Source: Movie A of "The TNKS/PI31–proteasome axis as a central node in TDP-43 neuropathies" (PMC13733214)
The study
The authors ask whether disease-associated forms of the protein TDP-43, which accumulates in ALS and frontotemporal lobar degeneration, affect proteasome activity and the movement of proteasomes along axons, using cell lines, cultured mouse neurons and a TDP-43 transgenic mouse.

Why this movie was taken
It is the GFP-only control for neurons expressing GFP-tagged TDP-43. Primary cortical neurons from wild-type E16.5 mouse embryos were transfected with GFP at day 5 in culture for 48 h, then incubated for 1 h with 1 µM MV151, a fluorescent probe that binds the catalytic subunits of active 20S proteasomes, and filmed live at day 7. Single panel; red is taken to be MV151, and the GFP channel is not shown. Nothing is labelled in the frames, so which process is the axon is not marked. No clock or scale bar is visible. The methods give 0.5 s per frame for tracking, but whether this applies to every frame of this file is not stated.

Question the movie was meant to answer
How do the MV151-labelled proteasomes behave over time in a control neuron, and do they move along its axon?

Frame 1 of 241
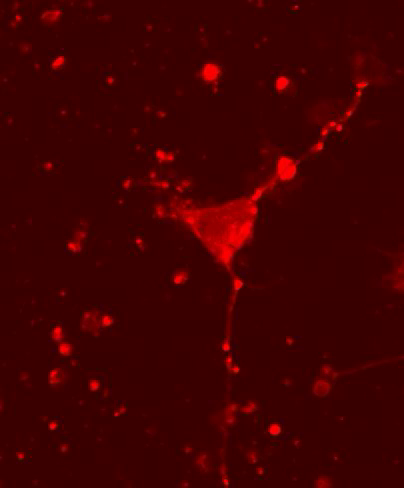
This cultured cortical neuron depends on proteasomes to degrade ubiquitin-tagged proteins, both in the cell body and far out in its processes. The 20S core holds the catalytic sites, and MV151 binds them covalently, so its signal marks where cores that were active at labelling now sit; it also inhibits the sites it occupies, so it does not report ongoing degradation. In other work, axonal proteasomes diffuse slowly or travel on microtubules with kinesin and dynein, through adaptors such as PI31 or on membrane vesicles. This control tests whether such movement occurs without added TDP-43, the baseline against which the disease-associated forms are judged.

The neuron has a triangular soma filled with diffuse MV151, as expected for an abundant proteasome pool, with a brighter region along one side that may be perinuclear crowding or probe held in lysosomes. Two processes leave it, one long and thin, the other shorter and beaded; the long one is probably the axon. Both carry faint diffuse signal and discrete puncta, probably proteasome clusters or proteasomes on vesicles. The large round body on the beaded process could be a swelling or adhering debris, since similar bright bodies lie off the cell. Whether any puncta move, one frame cannot tell.

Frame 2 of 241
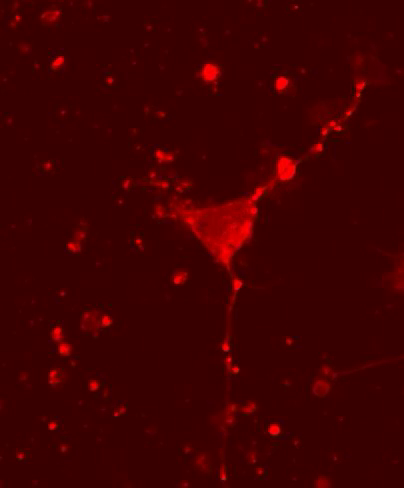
Over this single step, probably about half a second, the neuron's MV151-labelled proteasomes stay essentially where they were. The soma keeps its diffuse pool and brighter side, and most puncta in both processes hold their positions and order. That fits clusters that are tethered, paused or too slow to show displacement this quickly; it does not exclude transport, since motor-driven cargo often pauses between runs.

The only candidates for movement are distal. At the far visible end of the long process, two neighbouring puncta now look like one elongated spot, and at the tip of the beaded process the terminal punctum has changed shape and tilt. These could be short local jostling of proteasome-bearing structures or flexing of the thin process, but the whole field also shifts slightly, so neither counts yet as directed travel. The large round body on the beaded process is unchanged, leaving swelling versus debris unresolved.

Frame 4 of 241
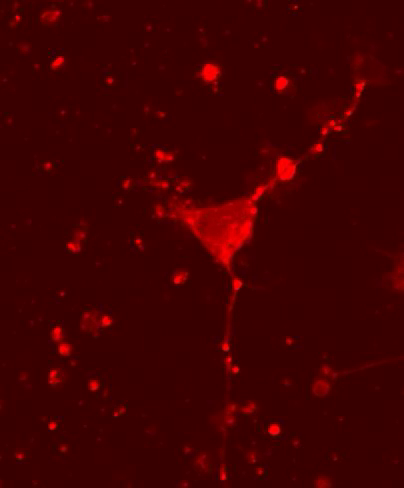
The neuron's proteasome-bearing puncta stay in place over these two steps, probably about a second. In both processes they keep their order and spacing, including the row beyond the large round body and the group partway down the long process. The two distal candidates from the last note have not become runs: the elongated spot far down the long process and the punctum at the tip of the beaded process have not advanced, so local jostling or process flexing now looks likelier than transport.

In other work, motor-driven cargo moves at roughly 1 µm/s. If this soma is a typical 10-15 µm across, a run at that speed would probably be visible here, so these puncta are most likely paused, tethered or moving much more slowly. The diffuse soma pool also looks unchanged, but individual cores could diffuse through it unseen, because uniform signal hides exchange.

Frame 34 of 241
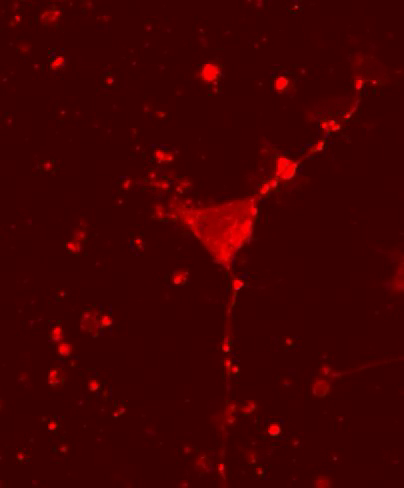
Over about 15 seconds, if the half-second interval holds, the neuron moves MV151-labelled structures outward in the beaded process while the soma and the particles around it stay put, so drift does not explain it. At the apparent tip, a small punctum stretches away from the terminal one, separates, covers roughly 2 µm in 2-3 s and then stops. That continuous path favours a short motor-driven run over a change of focus, and shows that the process continues past its bright tip. Between the soma and the round body, an elongated spot creeps outward and resolves into two: its front advances about 3 µm, near 0.2 µm/s, and its rear about 1 µm.

Beyond the round body, three neighbouring puncta draw together. At the far visible end of the long process, the punctum holds, then shifts a little over 1 µm toward the soma. These distances assume a 10-15 µm soma. The slower shifts could be brief motor steps between pauses, confined diffusion or flexing of the process. Opposite directions argue against whole-cell movement, but the axon's identity is still inferred.

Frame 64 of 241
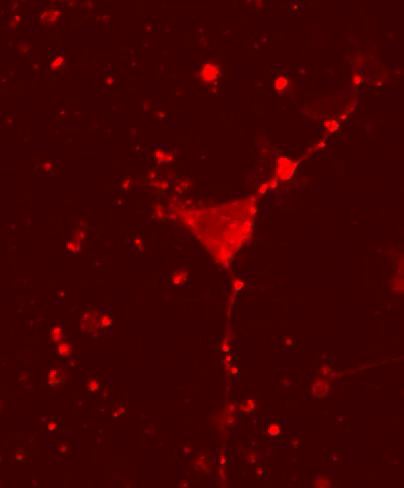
The neuron makes its longest outward run so far: in the beaded process, an MV151-labelled punctum splits from the spot just beyond the round body and moves away from the soma. It separates over the middle of the interval, holds briefly in the gap, and is then gone from the gap while the next cluster outward has become one compact body, probably because it has arrived there. Using the assumed soma size and half-second interval, it covers roughly 3 µm in 7 s, about 0.4 µm/s including the pause, in keeping with motor-driven, stop-and-go movement. The process around it stays nearly still, which argues against flexing, though loss of focus could mimic the last step. Past the apparent tip, the punctum that had stopped moves outward again by over 1 µm.

In the long process, the most distal punctum continues toward the soma by about 1 µm, possibly slow dynein-driven movement, while the trio's middle punctum slips back about 1 µm after an outward shift. Movement thus occurs in both directions, and because dendrites contain microtubules of mixed polarity [PMC7375809], direction alone cannot identify the motor. Beside the distal beaded process, a faintly labelled sheet begins to spread toward a nearby particle, probably a thin lamella of this process or of an adjoining cell.

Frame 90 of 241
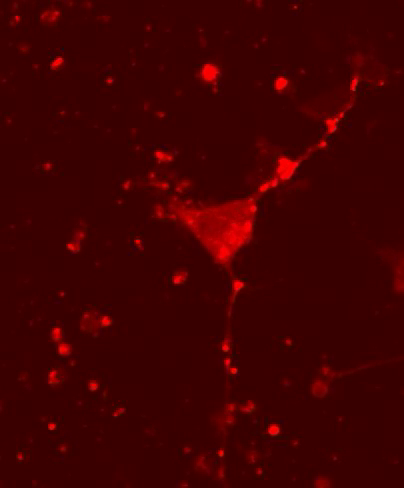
The neuron keeps moving MV151-labelled structures, but in short steps, and one step partly reverses. In the beaded process, signal leaves the body that had become compact, only 1-3 s after the recent arrival, and joins the small punctum beyond it as a larger, elongated spot with a clear gap behind it. This is probably the same cargo passing through, but the signals merged, so its identity is lost. The elongated spot then waits for several seconds until, near the end, part of it draws back into the body, leaving a thinner punctum outside. Such splitting and return fits two or more cargoes, perhaps pulled by opposing motors, better than one moving object. Farther out, the terminal punctum gradually stretches toward the soma without detaching, while nearer the soma two puncta draw together again.

In the long process, the most distal punctum moves another 1 µm or so toward the soma, mostly late. Repeated inward steps favour slow, dynein-driven transport with pauses over random diffusion, though one particle cannot settle it. The trio's middle punctum shifts slightly outward while its neighbours barely move, arguing against the whole process sliding. Most puncta remain confined, probably tethered or paused.

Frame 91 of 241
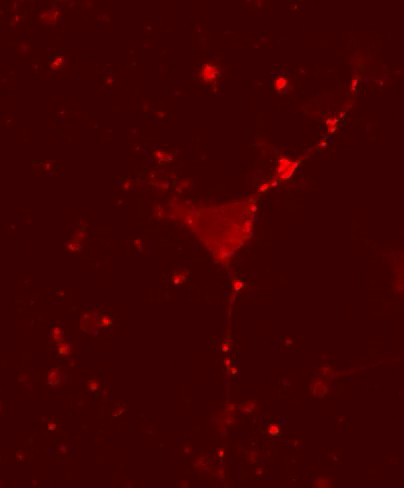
The neuron has almost certainly not lost proteasomes here: MV151 signal falls abruptly in the soma and both processes, but also in the particles and out-of-focus bodies off the cell, all in one step of probably half a second. Covalently bound probe should not leave its cores that fast, and degradation or export would not dim neighbouring debris too, so a change in illumination, focus or image processing is likelier. Brightness should not be compared across this step.

No transport is evident. The puncta in both processes keep their positions and order, including the most distal one in the long process, consistent with a pause. With less haze, the soma's brighter side shows discrete puncta along its edge over a weaker diffuse pool, which fits probe-rich clusters or lysosomes better than crowding alone. The large round body now shows a cleft roughly parallel to the process, so it is probably several packed structures rather than one uniform swelling, though debris remains possible.

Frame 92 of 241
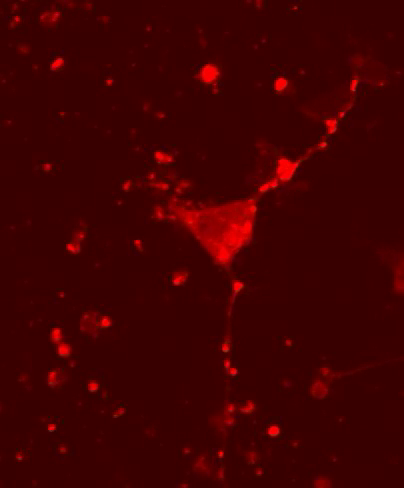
The neuron's proteasome pool has not changed. MV151 signal returns in the soma, both processes and the off-cell particles within one step, probably about half a second. Covalently labelled cores could not be lost and replaced that fast, so this confirms that the previous dimming was an imaging effect.

No transport is evident. The puncta in both processes keep their order and spacing, and the slight shift of the most distal one in the long process is shared by neighbouring particles. It therefore remains paused, or too slow to show movement over one step.

The cleft in the large round body is nearly hidden again, probably because bright signal masks it rather than because its parts fused. In the soma, a dimmer central zone lies between the labelled left corner and the brighter side. It may be the nucleus, with more probe in the surrounding cytoplasm or lysosomes, but no nuclear marker tests this.

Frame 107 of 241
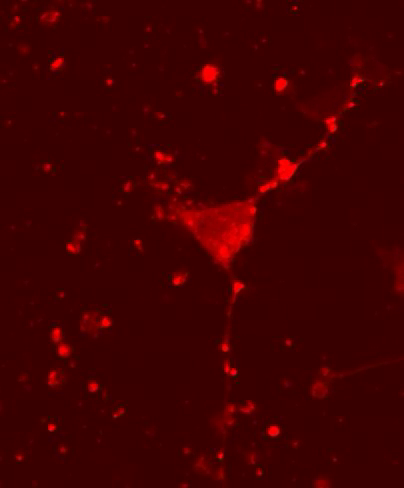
The neuron makes another outward transport step in the beaded process. The small MV151-labelled punctum beyond the two-lobed cluster hardly moves at first, then advances steadily toward the tip while the round body and soma stay put. On the assumed soma size and frame interval, it covers about 2 µm, mostly in the last 5 s, at roughly 0.4 µm/s. A pause followed by steady, one-way movement fits a motor-driven run better than free diffusion, although the motor remains unknown.

As it nears the tip, the terminal punctum shortens on its soma-facing side and tilts, reversing its earlier stretch; this may be a tethered cluster changing shape or several structures rearranging. The two-lobed cluster briefly shows a clearer gap but does not separate.

In the long process, the trio's middle punctum shifts outward by about 0.5 µm toward its distal neighbour, continuing its earlier direction. The most distal punctum does not continue inward, so its slow dynein-like movement has at least paused. Most puncta remain confined.

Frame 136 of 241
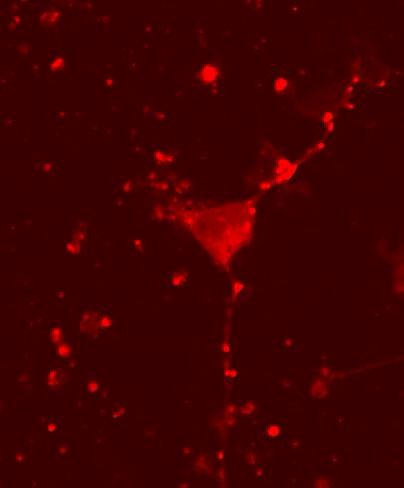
Proteasome-bearing structures now travel in both directions at the far end of the beaded process. The terminal cluster sheds one MV151-labelled punctum toward the soma within the first few seconds; it moves roughly 1.5 µm and then stalls. A second leaves the other way, crosses a gap of about 4 µm and merges by the end with the punctum that went there earlier, near 0.3 µm/s on the assumed scale. This steady, one-way progress along the same path favours motor-driven transport over diffusion. The cluster was therefore several structures, sitting where the process probably bends or branches.

Nearer the soma, the outer of two puncta moves about 1.5 µm to the round body, mostly within some 5 s, leaving its partner behind. That body again shows its cleft, supporting packed structures over a single swelling.

The soma also rearranges: a compact bright body at the base of the long process loses its outline over about 5 s, and the brighter side dims by roughly a tenth while a nearby off-cell particle does not. Labelled clusters there have either dispersed or left the focal plane.

In the long process, the trio's middle punctum steps outward early to lie beside its neighbour, then stops. The most distal punctum stays paused.

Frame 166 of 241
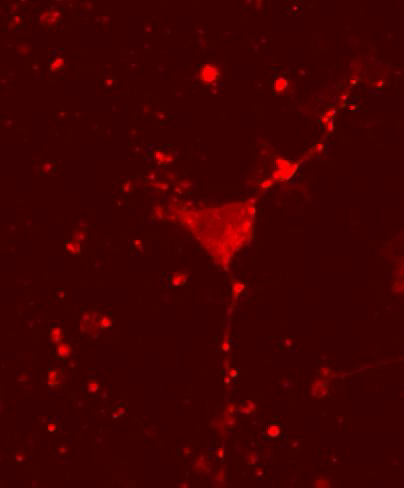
The neuron keeps moving proteasome-bearing structures both ways, slowly and in steps. In the beaded process, the MV151-labelled punctum shed toward the soma is no longer stalled: it creeps inward throughout, most noticeably at the end, covering about 1.5 µm at roughly 0.1 µm/s on the assumed scale. Persistent direction suggests hindered motor transport, though slow diffusion could still carry it this far. The two-lobed cluster ahead of it opens up, as its outer lobe stretches and resolves into two puncta. It therefore holds at least three structures, probably packed at one stopping place.

In the long process, the trio's middle punctum rests beside its neighbour, then late on moves about 1 µm outward past it. Passing without visible merging suggests distinct cargoes, possibly on separate tracks. The most distal punctum edges inward by perhaps 0.5 µm, too little to establish renewed transport.

Beside the round body, the inner punctum lengthens toward it late, narrowing the gap. The soma's diffuse pool shows no clear redistribution.

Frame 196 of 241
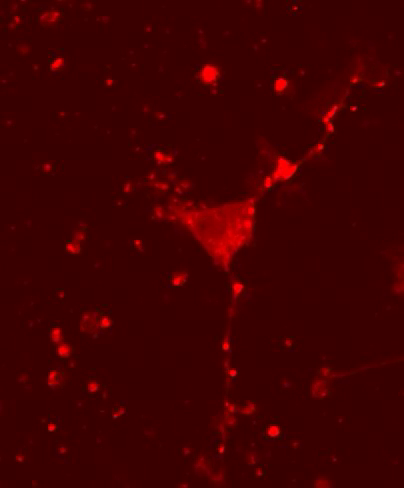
The neuron now moves proteasome-bearing cargo outward in the long process, in its clearest run there so far. The trio's middle MV151-labelled punctum, having passed its neighbour, creeps outward at first, then accelerates late and reaches the next cluster toward the far end. It covers about 4 µm, nearly 2 µm of it in 2.5 s, near 0.7 µm/s on the assumed scale. Slow progress followed by a fast directed run suggests release from hindrance and motor-driven transport. If this process is the axon, where microtubules point plus-end-out [PMC7375809], kinesin would be the likely motor. The most distal punctum edges inward late by only about 0.5 µm.

In the beaded process, the inward-creeping punctum advances about 2 µm and merges optically with the outer lobe of the multi-part cluster. This arrival supports a shared stopping place, although crowding and fusion look alike here. Beside it, the faint sheet that had spread toward a nearby particle draws back, so it is probably a motile lamella of this process or of an adjoining cell.

The punctum beside the round body becomes more compact and tilts late, without clear travel.

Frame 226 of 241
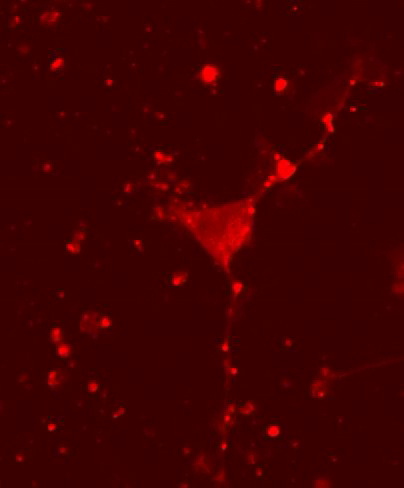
The neuron carries cargo through one cluster and rearranges cargo at others. In the long process, the MV151-labelled punctum that had run outward brushes past the next cluster and keeps going, about 2.5 µm at under 0.2 µm/s. Its signal overlaps the cluster for several seconds, but the nearer cluster body stays behind unchanged and the path continues without a jump, so it is probably the same cargo slowed rather than captured. The most distal punctum creeps inward early, by about 0.5 µm, then stops.

In the beaded process, a small punctum emerges from the round body roughly 10 s in, if the half-second step holds, then stays beside it. It sits off the main line, toward a faint side extension that may be a branch. This supports packed structures rather than solid debris, though a shape change or focal shift could also reveal it. The adjacent soma-facing punctum lengthens and resolves into two. Farther out, the multi-part cluster's stretched outer lobe draws soma-ward into a compact body, mostly over about 2.5 s. Past the apparent tip, the merged distal spot lengthens and shows two parts again, so its cargoes had probably gathered without fusing.

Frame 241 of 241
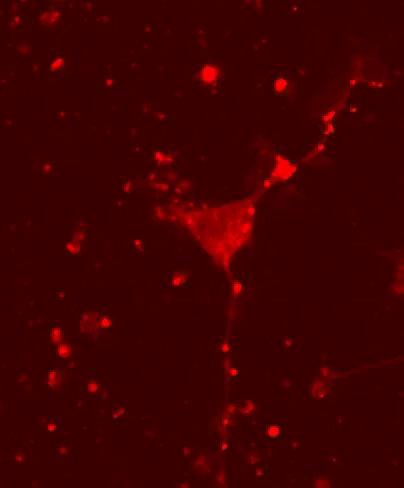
The neuron keeps collecting and releasing proteasome-bearing structures at the same stopping places in the beaded process. The outer of the two MV151-labelled puncta on the soma side of the round body moves roughly 1 µm into it about midway, leaving its partner behind. The small off-axis punctum also draws back against the body, so its emergence was not a lasting departure. Farther out, the multi-part cluster opens a gap again as its outer lobe stretches toward the tip, reversing the recent compaction. Such reversals fit loosely tethered cargo, perhaps pulled by opposing motors, though they could be passive rearrangement.

In the long process, the punctum that left its cluster creeps outward another 0.5 µm or so, while the most distal one stays paused.

Across the movie, then, this control shows slow, stop-and-go movement both ways in a minority of puncta. Without an axon marker, axonal transport remains probable rather than proven, and MV151 puncta could include probe in lysosomes.

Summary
The neuron carries proteasomes in a diffuse soma pool and as puncta along two processes. MV151 marks cores that were active at labelling, not ongoing degradation. Over about 2 min (at 0.5 s per frame), most puncta stay confined while a few move in steps, in both directions.

In the beaded process, a punctum leaves the apparent tip outward at about 5-8 s, another runs outward from just beyond the round body at about 25-31 s, and a third at about 49-53 s. At 53-68 s, the distal cluster sheds one punctum toward the soma and one away from it; the outward one joins the first departure, and the inward one reaches the multi-part cluster by about 98 s. In the long process, the most distal punctum creeps inward with pauses, roughly 5-6 µm in all on the assumed 10-15 µm soma. A middle punctum passes its neighbour, runs outward at 83-98 s, peaking near 0.7 µm/s, and probably continues slowly past the next cluster. Pauses followed by directed runs fit motor transport; slower steps could be diffusion or tethered jostling. In the soma, a compact bright body at the base of the long process disperses or leaves focus at about 56-61 s. The dimming near 45 s is an imaging effect.

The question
Partly answered. MV151-labelled structures do move in this control neuron: most hold their places, and a minority travel slowly, both ways, with pauses. Frames 11-17, 50-64, 92-107, 110-136 and 166-241 show the best outward movements, frames 107-196 an inward one, and frames 1-92 repeated inward steps in the long process, while the cell outline stays put.

Axonal movement is probable but unproven, because the long process is only inferred to be the axon. Puncta may also be vesicles or lysosomes holding probe rather than proteasomes. Speeds rest on assumed scale and timing: the companion GFP-TDP movies advance about 2 s per frame on their own clocks, and at that rate these speeds would be four times lower. One neuron cannot show how TDP-43 changes transport.

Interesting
1. Cargo repeatedly stops, gathers and leaves at the round body, the multi-part cluster and the apparent tip (frames 11-241). These may be synaptic, branch-point or microtubule-gap stations, or early swellings. Recurrence is fairly certain, the cause is not. Test: co-image microtubules, synaptic markers and GFP to outline the process.

2. In the long process, one punctum moves outward past a near-stationary neighbour and then a cluster (frames 107-241), while the most distal punctum has moved inward. Cargoes may differ in motors, adaptors or tethering. I am fairly confident they are distinct. Test: photoactivatable proteasome subunits, with PI31, kinesin or dynein perturbed.

3. Discrete puncta line one side of the soma beside a dimmer, probably nuclear zone (frames 91, 166, 241). They could be proteasome clusters, or lysosomes holding probe or proteasomes taken up by autophagy; a companion movie shows similar granules beside a dim oval. My confidence in the puncta is good, in their identity low. Test: co-image LysoTracker and a tagged 20S subunit, with epoxomicin pre-block to reveal non-proteasomal MV151 signal.

4. A faint sheet beside the distal beaded process spreads toward a nearby particle (frames 34-131), then withdraws (frames 166-241). It may be a motile lamella carrying diffuse proteasomes or probe. The change is fairly certain, the owner is not. Test: GFP and actin in the same neuron.

